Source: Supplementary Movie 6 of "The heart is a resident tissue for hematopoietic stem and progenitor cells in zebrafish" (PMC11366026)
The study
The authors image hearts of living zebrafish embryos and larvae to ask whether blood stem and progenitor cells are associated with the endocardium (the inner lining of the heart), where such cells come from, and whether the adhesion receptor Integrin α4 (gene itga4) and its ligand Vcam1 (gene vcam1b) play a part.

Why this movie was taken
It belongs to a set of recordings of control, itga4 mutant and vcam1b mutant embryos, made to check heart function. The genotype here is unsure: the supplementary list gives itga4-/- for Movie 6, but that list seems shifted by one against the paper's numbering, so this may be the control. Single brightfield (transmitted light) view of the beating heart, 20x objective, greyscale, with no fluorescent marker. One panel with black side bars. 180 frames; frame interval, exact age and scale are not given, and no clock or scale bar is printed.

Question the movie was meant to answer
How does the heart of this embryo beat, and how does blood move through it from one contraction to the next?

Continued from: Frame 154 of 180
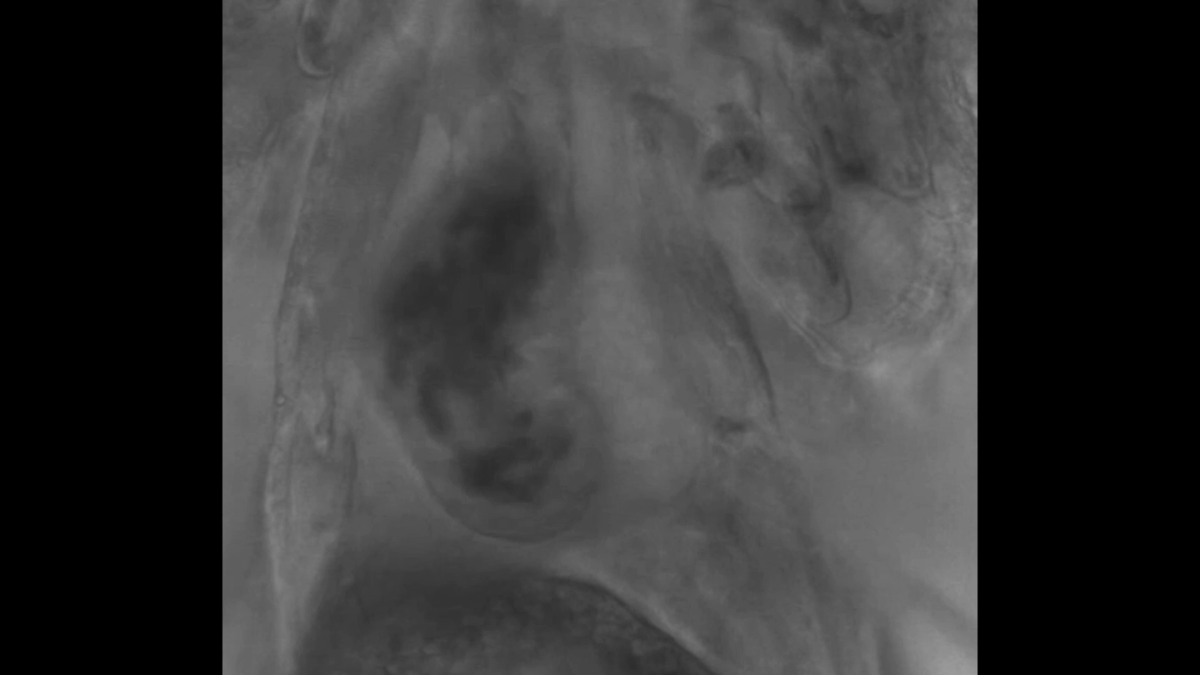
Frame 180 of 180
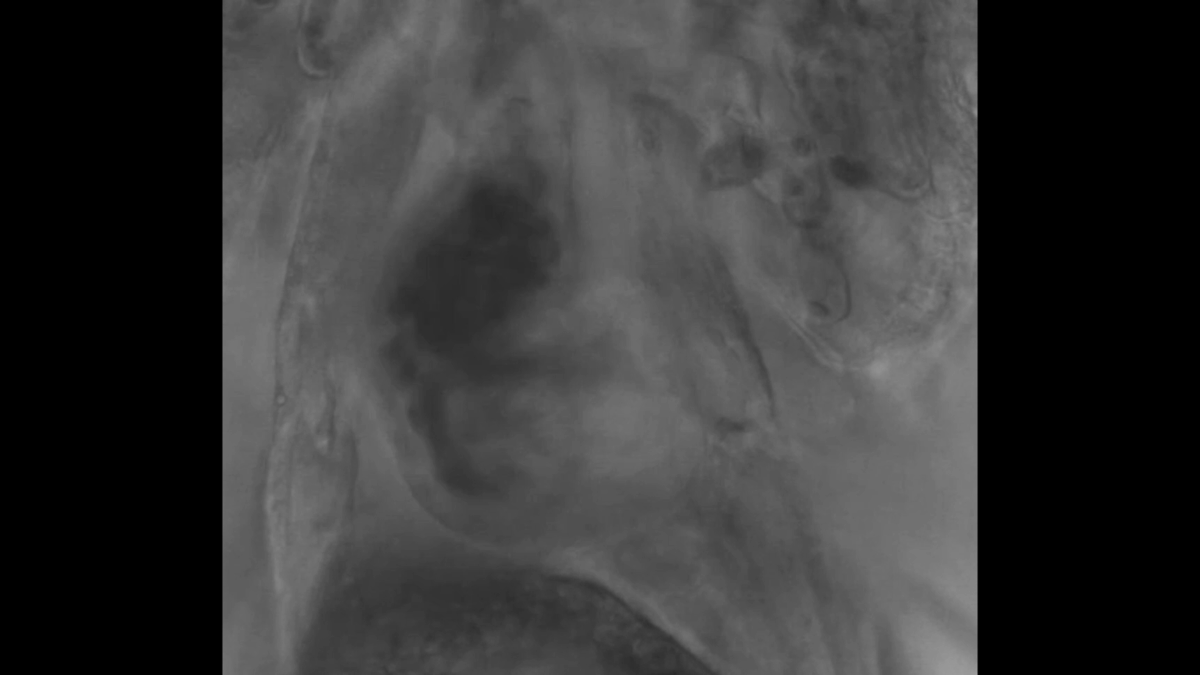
The atrium has just contracted and is finishing its transfer, so the movie ends with the ventricle slightly earlier in filling than in frame 154. A blurred streak of red cells still crosses from the nearly empty atrium toward the ventricle's outer wall. Most cells are packed on the headward side of this stream, while a thinner tail follows the outer curvature and has not yet curled around the tip. The stream therefore probably strikes the outer wall and divides, with the return coil forming later. This directly supports the inflow path inferred earlier.

In the beat leading here, the ventricle ejected headward and paled over one to two frames while the atrium filled, leaving residual ventricular clusters. As before frame 154, the first atrial blood appeared on the side next to the ventricle and canal, with the yolkward corner filling later. The venous entry is therefore not located, and some backflow remains possible.

Across the recording, the heart completes about 40 coordinated cycles of mainly forward pumping, with incomplete ventricular emptying. This shows no obvious pump failure, but cannot identify the genotype or reveal blood stem cells on the endocardium.

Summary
The heart works as two muscular pumps in series. The atrium collects venous blood while the ventricle ejects, then contracts and refills the relaxing ventricle. Haemoglobin makes the red cells dark enough to trace this without a label. Over frames 3–5 the ventricle paled and sent a column headward, the atrium packed with red cells, and a narrow strand then carried them across the probable atrioventricular canal. This cycle repeats about every 4.5 frames, or roughly 40 times in the movie, without a dropped beat or lasting pause; the mean period differs by only about 1% between the two halves. Within a beat the atrium takes about 0.6 of the cycle to fill and about 0.2 to empty. The ventricle filled to nearly the same limits at frames 37, 64, 95, 126 and 154, so it neither dilated nor visibly tired; the small outward offset at frame 126 matches an earlier moment in the beat, as in frame 1. At frame 180 the atrium was again discharging, with its stream apparently dividing at the ventricle's outer wall. The frame interval is unknown, so no rate per minute can be given, and the apparent period assumes that sampling did not skip whole beats. Small beat-to-beat timing differences cannot be separated from uneven frame spacing.

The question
The movie answers this partly. It shows a regular, coupled beat with mainly forward flow. Frames 3–4 show ventricular ejection with atrial filling, frame 5 shows transfer to the ventricle, and frames 37–154 show repeated filling to similar limits. Frame 180 catches transfer again. The direction is inferred from paired loss and gain of blood, because individual cells cannot be followed at four to five samples per beat. Valve leaflets, brief backflow, heart rate and ejection fraction are unresolved. No gross pump failure is visible. The embryo is probably the control, because the files for Movies 4 and 5 each match the list entry one number lower; a control alone permits no conclusion about Integrin α4, and blood stem cells cannot be identified here.

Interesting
Ventricular inflow seems to follow a repeatable curve along the outer wall toward the tip, leaving a cell-poor zone (frames 64, 95, 126, 180). Endocardial regions may therefore feel different shear, which could affect where blood cells attach. I am fairly confident of the pattern but not of its effect. Fast light-sheet tracking of red cells with a flow-responsive klf2a reporter could test it.

Some red cells remain in the ventricle after ejection (frame 4, and the beats before frames 126, 154 and 180). They may be ordinary residual volume or cells sheltered between trabeculae. Retention is moderately certain, its site is not. Fast imaging of labelled red cells and endocardium would show whether particular cells persist over several beats.

A diffuse dark zone joins the ventricle's yolk-facing end to the atrial side in every beat sampled early in ejection (for example frames 33, 87, 123 and 150), and it precedes dense atrial filling. It stays until the atrium empties, which fits overlap with the filling atrium or out-of-focus venous inflow better than a brief leak. Backflow is still possible: in other work on zebrafish, reversing flow at the canal is most pronounced on the second and third days of development [PMC2773122], and the age here is unknown. Confidence in the cause is low. High-speed imaging of the valve with particle tracking, in genotyped siblings, would separate these.

